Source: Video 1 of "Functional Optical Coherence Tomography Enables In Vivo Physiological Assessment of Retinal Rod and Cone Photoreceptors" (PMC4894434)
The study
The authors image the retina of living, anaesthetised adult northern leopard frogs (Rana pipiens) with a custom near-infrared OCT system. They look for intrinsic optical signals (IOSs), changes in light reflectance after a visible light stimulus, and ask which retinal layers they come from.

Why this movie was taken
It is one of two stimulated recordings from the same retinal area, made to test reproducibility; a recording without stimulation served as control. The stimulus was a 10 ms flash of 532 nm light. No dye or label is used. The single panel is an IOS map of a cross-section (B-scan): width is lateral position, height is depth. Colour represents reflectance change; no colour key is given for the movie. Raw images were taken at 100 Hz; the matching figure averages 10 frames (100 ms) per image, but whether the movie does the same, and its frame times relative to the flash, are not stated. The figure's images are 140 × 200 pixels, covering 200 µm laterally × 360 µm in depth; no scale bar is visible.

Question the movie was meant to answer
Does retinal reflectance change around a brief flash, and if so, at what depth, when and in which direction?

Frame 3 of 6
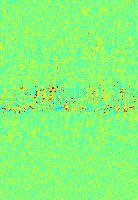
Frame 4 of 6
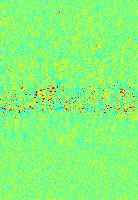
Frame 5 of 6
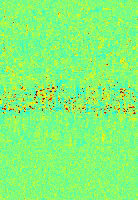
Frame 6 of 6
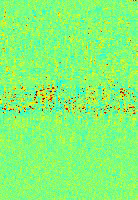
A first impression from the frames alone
One-step onset of a layer-confined reflectance change that keeps one fixed spatial pattern while it deepens. Seen: the band is already populated in frame 3 (quiet in frames 1-2 according to the notes). Frames 4-6 show almost the same mosaic of sites with the same signs, mainly stronger and more complete, with no recovery. Inference: the later change looks like one spatial pattern multiplied by a rising, saturating amplitude, not a succession of new patterns. That limits movement after the step to much less than a speckle grain. It suits a small, sustained change in outer-segment length, disc spacing or protein distribution. A single step displacement followed by creep would look the same.

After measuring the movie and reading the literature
Flash response pattern persists, but not perfectly locked
After a brief flash, the light-sensing layer of a living frog retina abruptly changes its fine reflectance pattern and keeps much of it for seconds, as the source paper already shows; a tightly fixed pattern was seen in only two of five recordings, and its later strengthening is mixed with slow drift also seen without a flash.

Limits first: there was no raw version of this movie, no unstimulated movie and no phase data, so the cause and the proposed rigid-shift test on its own frames could not be settled.

A brief green flash makes frog photoreceptors change how they scatter near-infrared light. In this movie the band is quiet in frames 1-2 and strongly patterned from frame 3, an eight-fold rise in contrast between frames 1 and 3. An abrupt outer-retina onset appears in all five time series examined. In the one raw series, the photoreceptor and RPE images break between frames 100 and 101, well above sham times, with little break in the inner plexiform layer. That frame 101 is the flash is inferred.

The fixed-pattern claim is mostly right for this recording but overstated. Signs agree at 99% of strong sites, and one mode carries 90-96% of the variance. Yet frames 3 and 6 correlate at 0.79-0.89, where noise would allow 0.93-0.98, and 15% of final positive sites were barely present in frame 3. Deepening is recruitment: sites rise from 199 to 329 while those already active stay flat. Elsewhere the lock is weaker: 0.66 in s4, inflated by compression, 0.60 in the repeat trial, 0.27 after a 500 ms flash, and 0.56 within about 1.4 s in the raw series. The few negative sites fade. The paper's single-pixel traces include steps, ramps and recoveries, so one shared time course is not right.

Two confounds matter. The figure panels are labelled as 1 s bins, so "one step" is coarse; the paper separately shows onset within 10 ms. And the no-flash control develops sparse changes from 1-2 s in outer and inner retina, so late deepening is probably partly drift. Frames 1-2 also appear to belong to the baseline, which quiets them by construction.

The inference that later movement is much less than a speckle grain is not secure: simulated rigid shifts also give locked maps, and after a one-pixel step a further 0.8 pixel leaves a correlation of 0.80. A rigid shift explains only 11% or less of the outer-segment and RPE changes in the raw movies, although a 0.16-0.18 pixel axial offset was measured there in s10. Non-uniform, internal or out-of-plane change is favoured, but length, disc spacing and protein distribution cannot be told apart.

Onset, layer and persistence are in the source paper. Later phase studies describe fast, lasting outer-segment movements and speckle loss. What remains is a modest persistence measurement, of low interest.

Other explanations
1. Rigid axial step then creep (about 10% as sole cause). For: simulated shifts also give locked, growing maps (0.6 px plus 0.2 px creep: correlation 0.98, amplitude ratio 1.26; 1.0 px plus 0.8 px: correlation still 0.80); s10 has 0.16-0.18 px axial offsets in OS/RPE. So a locked map does not exclude movement. Against: rigid shift explains little of the raw change (2 of 2 raw movies). Out-of-plane motion and non-uniform swing remain open. 

2. Slow drift or haemodynamics (about 5% for the onset; about 60% likely to add to the late deepening). For: the no-flash control, Fig 3a1, shows sparse outer and inner changes by 1-2 s, growing to 3-4 s; inner retina grows here too; s10 has strong rhythmic modulation; s3 already has a repeatable band pattern before the flash (f1-f2 correlation 0.79, carrying 0.25 into frame 3). Against for onset: control 0-1 s is nearly quiet. 1 control panel row, not quantified.

3. Shared-baseline and ratio arithmetic (under 5% for the whole effect; a real minor part): deep noise reaches only 0.25, against 0.79-0.93 in the band. 

4. Codec freezing: unlikely in main, where deep noise stays near 0.25; serious in s4, where late background frames correlate 0.86-0.99; s10 has held frames of 2-3.

5. Elongation, disc spacing or protein redistribution: cannot be separated with intensity data.

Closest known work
Nearest opened: PMC4894434 (source, read): same onset, layer and persistence; it does not test pattern lock, and its pixel traces argue against one time course. 
PMC6692410 (Spahr 2019, passages opened): human retina; speckle changes considerably over about 14.6 s while outer-segment phase still reports elongation; same speckle-loss issue, but phase data and another species. 
PMC12775420 (2026, passages opened): rapid rod outer-segment contraction, lasting seconds in rodents; similar fast persistent change, measured by phase. 
PMC11186825 (2024, passages opened): PCA and clustering of phase traces separate a fast outer-segment from a slower RPE signal, so more than one time course in this band in rats. 
PMC9013890 (review, passages opened): frog outer-segment shrinkage, shorter disc spacing, phototropic swing. 
PMC4428573 (Wang 2014, cited in that review; NOT opened): by title, functional OCT of transient phototropic change of outer segments; probably the closest mechanistic paper.
Left as new: only the numbers for how well the pattern persists.

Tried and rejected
- Same mosaic in the repeat trial: not found. Main versus s3 frame 6 peak cross-correlation 0.077, against 0.878 within main; a change of plane is not excluded.
- Linking s8 before/after to s4 maps: no match, best 0.07 for frame 3.
- Local 8x8 motion fit in s8: explains 4-11%, against 2-4% for permuted data.
- Negative sites: they go against the lock (main, 12 sites below -0.15 in frame 3 go from -0.50 to -0.17, 42% falling below half; s3, 21 sites from -0.29 to -0.03). Numbers are small and dark pixels invert poorly, so left undecided.
- s10 mode coefficient alone: not layer-specific, because IPL/OPL also jump (0.22 to 0.94 and 0.23 to 0.83) with the rhythmic motion; energy against sham times and block structure were used instead. 
- Shared-baseline check in s3: deep noise correlates only 0.01-0.06, so its baseline differs from main's.
- Fig 3c decline versus Fig 3b growth: frame-3 sites do not decline in main but fall from 0.317 to 0.245 in s3; loss of early pixels is a possible partial cause, not proven.

